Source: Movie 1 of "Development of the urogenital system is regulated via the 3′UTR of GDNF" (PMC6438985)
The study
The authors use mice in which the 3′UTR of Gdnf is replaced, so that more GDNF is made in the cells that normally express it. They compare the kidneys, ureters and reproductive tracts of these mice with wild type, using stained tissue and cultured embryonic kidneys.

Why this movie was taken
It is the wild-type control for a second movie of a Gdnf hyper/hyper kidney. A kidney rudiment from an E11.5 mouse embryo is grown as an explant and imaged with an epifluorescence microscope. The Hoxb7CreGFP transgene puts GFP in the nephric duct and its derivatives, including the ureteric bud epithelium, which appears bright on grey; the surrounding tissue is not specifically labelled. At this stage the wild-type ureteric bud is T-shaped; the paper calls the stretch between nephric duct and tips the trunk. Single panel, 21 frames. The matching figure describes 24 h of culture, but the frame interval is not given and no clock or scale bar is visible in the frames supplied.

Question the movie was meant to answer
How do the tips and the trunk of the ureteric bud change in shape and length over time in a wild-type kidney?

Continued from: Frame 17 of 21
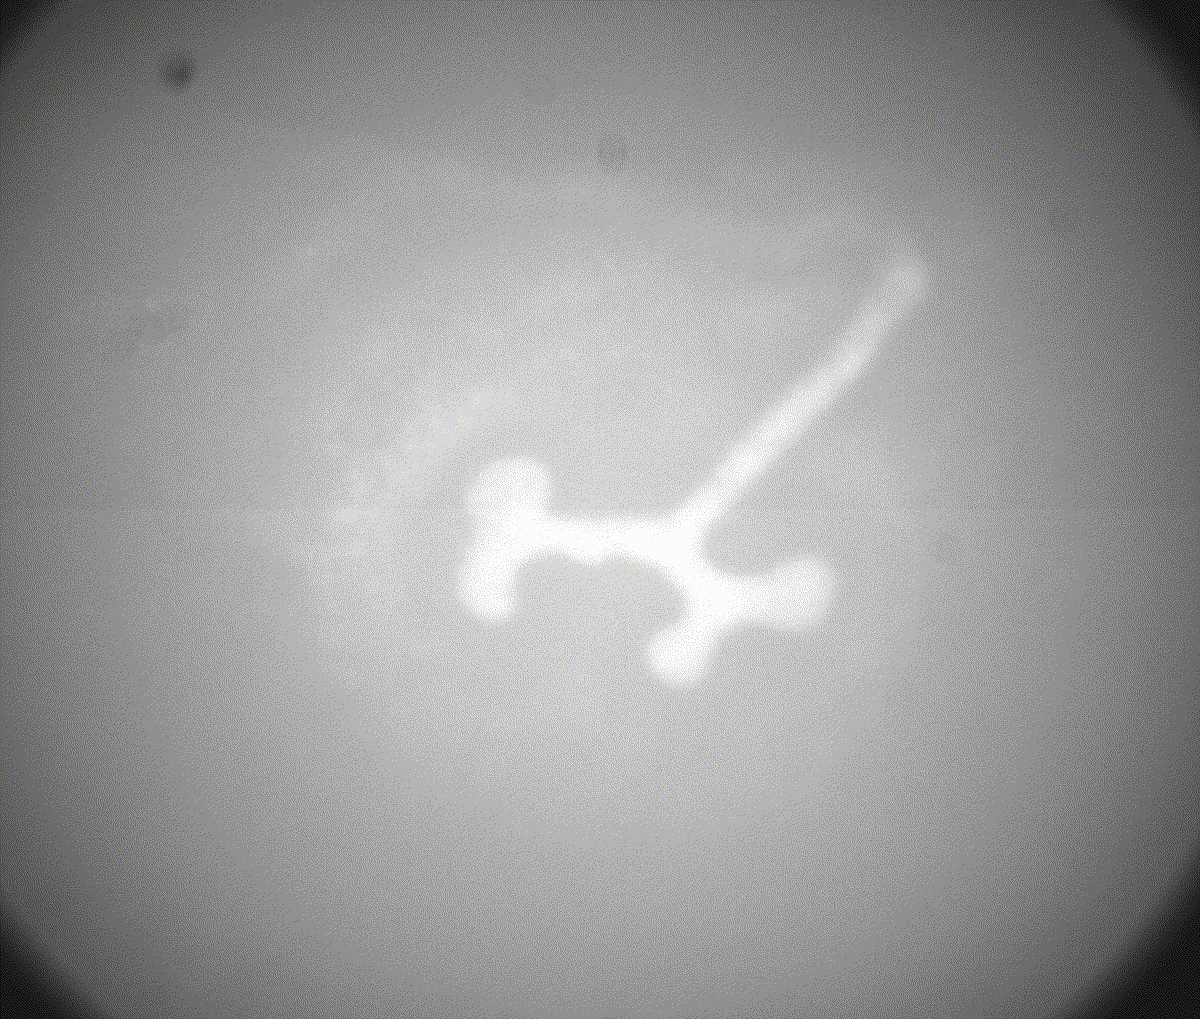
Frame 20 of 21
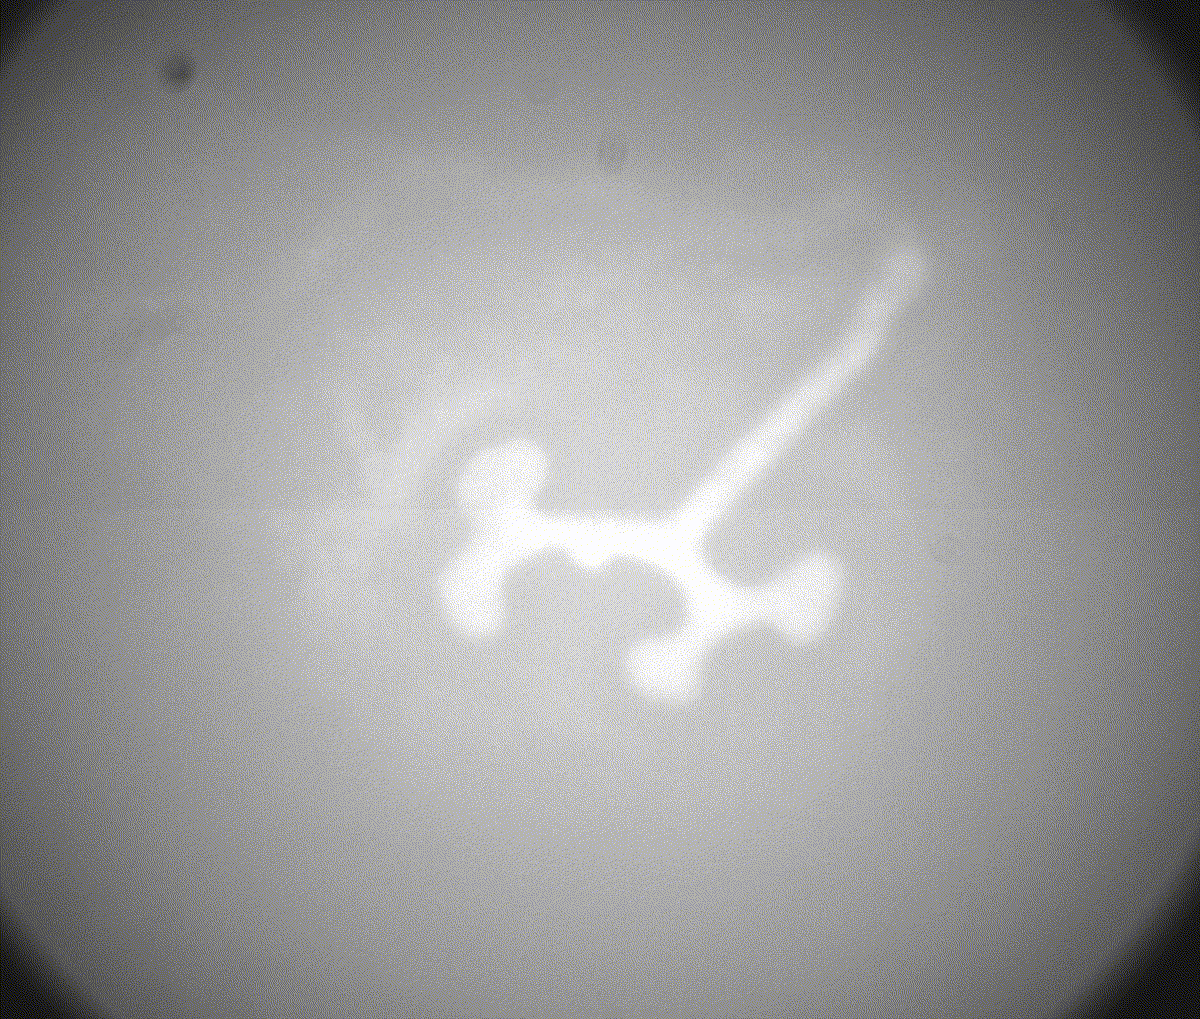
The ureteric bud is now preparing a third round of branching, because several of its four tips are turning from bulbs into broad, flattened ampullae. In the shorter arm, the outward-pointing daughter flares gradually into a wedge with two corners on a narrowed neck, and its sister flattens and widens too. Neither has a cleft. In the longer arm, the cleft has opened into a clear angle between the daughters; the duct-side bulb develops an oblique face and the margin-side finger becomes club-shaped. Each tip thus seems to repeat its parent's sequence, probably because RET-responsive cells and GDNF-producing mesenchyme are renewed around it.

The bump on the longer arm's stalk grows by about half and now protrudes distinctly. It enlarges even through the softer-focused frames of this interval, so focus alone does not explain it, and it may be a small lateral bud. Such buds from stalk do occur in cultured kidneys, but rarely (PMC4760680).

The trunk keeps its slender calibre and gains a few percent in length, while its outer bend sharpens, probably through tissue shifting or because the trunk is lengthening between its attachments. Wild-type growth remains concentrated in tips and their new stalks.

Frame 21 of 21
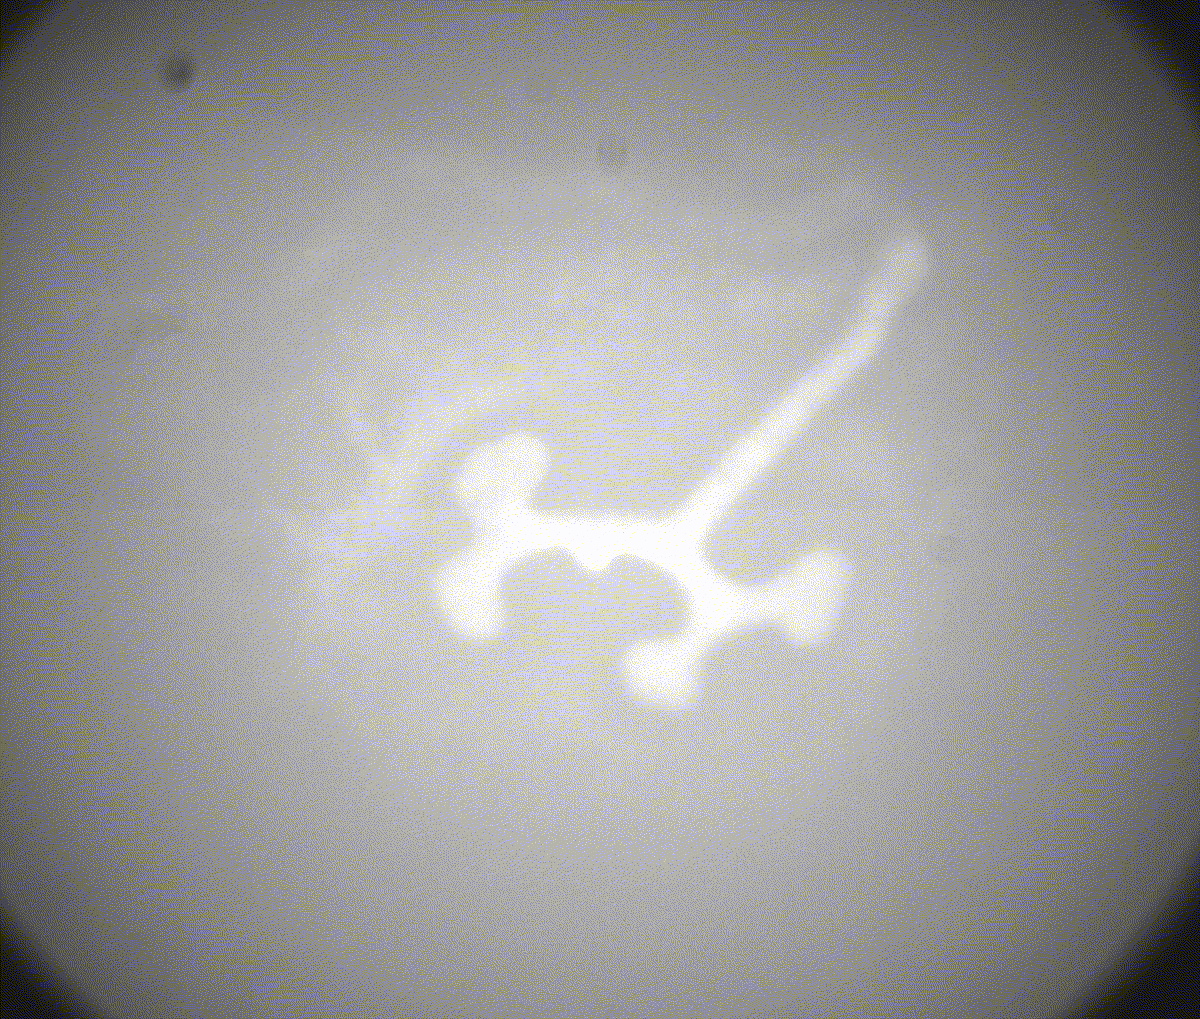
The ureteric bud ends the movie still preparing its third round of branching, with four tips flattening and no new split completed. The change is small over this single step. In the shorter arm, the outward-pointing daughter's wedge flares slightly further, its two corners joined by a nearly straight face, and its sister broadens a little. In the longer arm, the duct-side bulb's oblique face may have a first faint dent, and the margin-side daughter widens at its end. This fits growth shifting to the flanks of each ampulla, as it did before the previous split.

The bump on the longer arm's stalk protrudes further and looks slightly more pointed, which supports a small lateral bud, although a bud seen partly end-on remains possible.

The trunk stays slender and unbranched. Over the whole movie, two tips became four and the longer arm extended by more than 40%, while the trunk kept its calibre and its visible length rose by roughly a fifth. Wild-type GDNF dosage, probably acting through tip RET signalling, thus accompanies growth concentrated in tips and new stalks, with modest trunk elongation, the baseline for the hyper/hyper kidney.

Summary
The ureteric bud grows mainly at its tips. From other work, mesenchymal GDNF activates RET in tip cells, which mainly directs their movement toward new tips, while cells left behind build stalks (PMC4760680). This movie shows epithelial shape through Hoxb7CreGFP; it does not show GDNF, RET or cell division.

The bud starts as a T with two unequal tips (frame 1). The ampullae narrow briefly (frame 2), recover their width (frame 5), flatten (frame 8) and bifurcate (frame 11). The shorter arm starts later, but its cleft opens from frames 11–12 and is obvious by frame 14, when the longer arm has at most a dent. By frame 17 four tips extend on new stalks. They then flare into broad ampullae, with perhaps a first dent in one, but no third split is completed by frame 21. The trunk remains unbranched.

If the 21 frames span the 24 h of the matching figure, frames are about 1.2 h apart, so the first cleft appears near 12–13 h and is wide open near 16 h; this timing is an assumption.

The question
In this wild-type kidney the tips repeatedly swell, flatten and divide: two become four, and the daughters elongate and flare again. The longer arm extends by more than 40%. The trunk stays slender, its width unchanged, but its visible projected length rises by roughly 17–22%, depending on whether frame 1 or 2 is the start, and mostly after frame 8. Some of that may be tissue movement or refocusing of its outer end. Growth is therefore strongly, but not exclusively, in tips and new stalks. By eye, the companion hyper/hyper bud has much more swollen tips on a shorter trunk from the outset.

The movie answers shape clearly (frames 5, 11, 17 and 21) and length only partly, because it is one explant in projection without scale or clock. It cannot by itself show that GDNF dosage sets this balance.

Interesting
The longer arm grows a bump midway along its stalk, first detectable near frame 13 and distinct by frames 20–21. It could be a lateral bud; new tips from trunks are rare in cultured kidneys (PMC4760680). It enlarges even in softer-focused frames, so I am fairly sure it is real, but not that it will grow. Longer culture, confocal imaging and tip markers (Ret, Wnt11) would test this.

The same arm's middle narrows by more than a quarter between frames 5 and 11, mostly by frame 8, as its tip flares. Ampulla epithelium may be converting to stalk by cell intercalation, as reported in other ureteric explants (PMC12710801), or its lumen may shrink. The narrowing is fairly certain, the mechanism unknown. Membrane-labelled cell tracking and lumen imaging would separate these.

A faint curved band emerges in tissue beyond the longer arm's tips from about frames 13–15 and is clear and granular by frames 17–21, set off by a darker gap. It could be condensing mesenchyme, stroma or autofluorescent dying cells. Out-of-focus nephric duct is less likely, because a faint line that is probably that duct runs separately from the trunk's outer end. I have low confidence in any of these. Staining for SIX2, cleaved caspase-3 and GFP, with optical sections, would distinguish them.

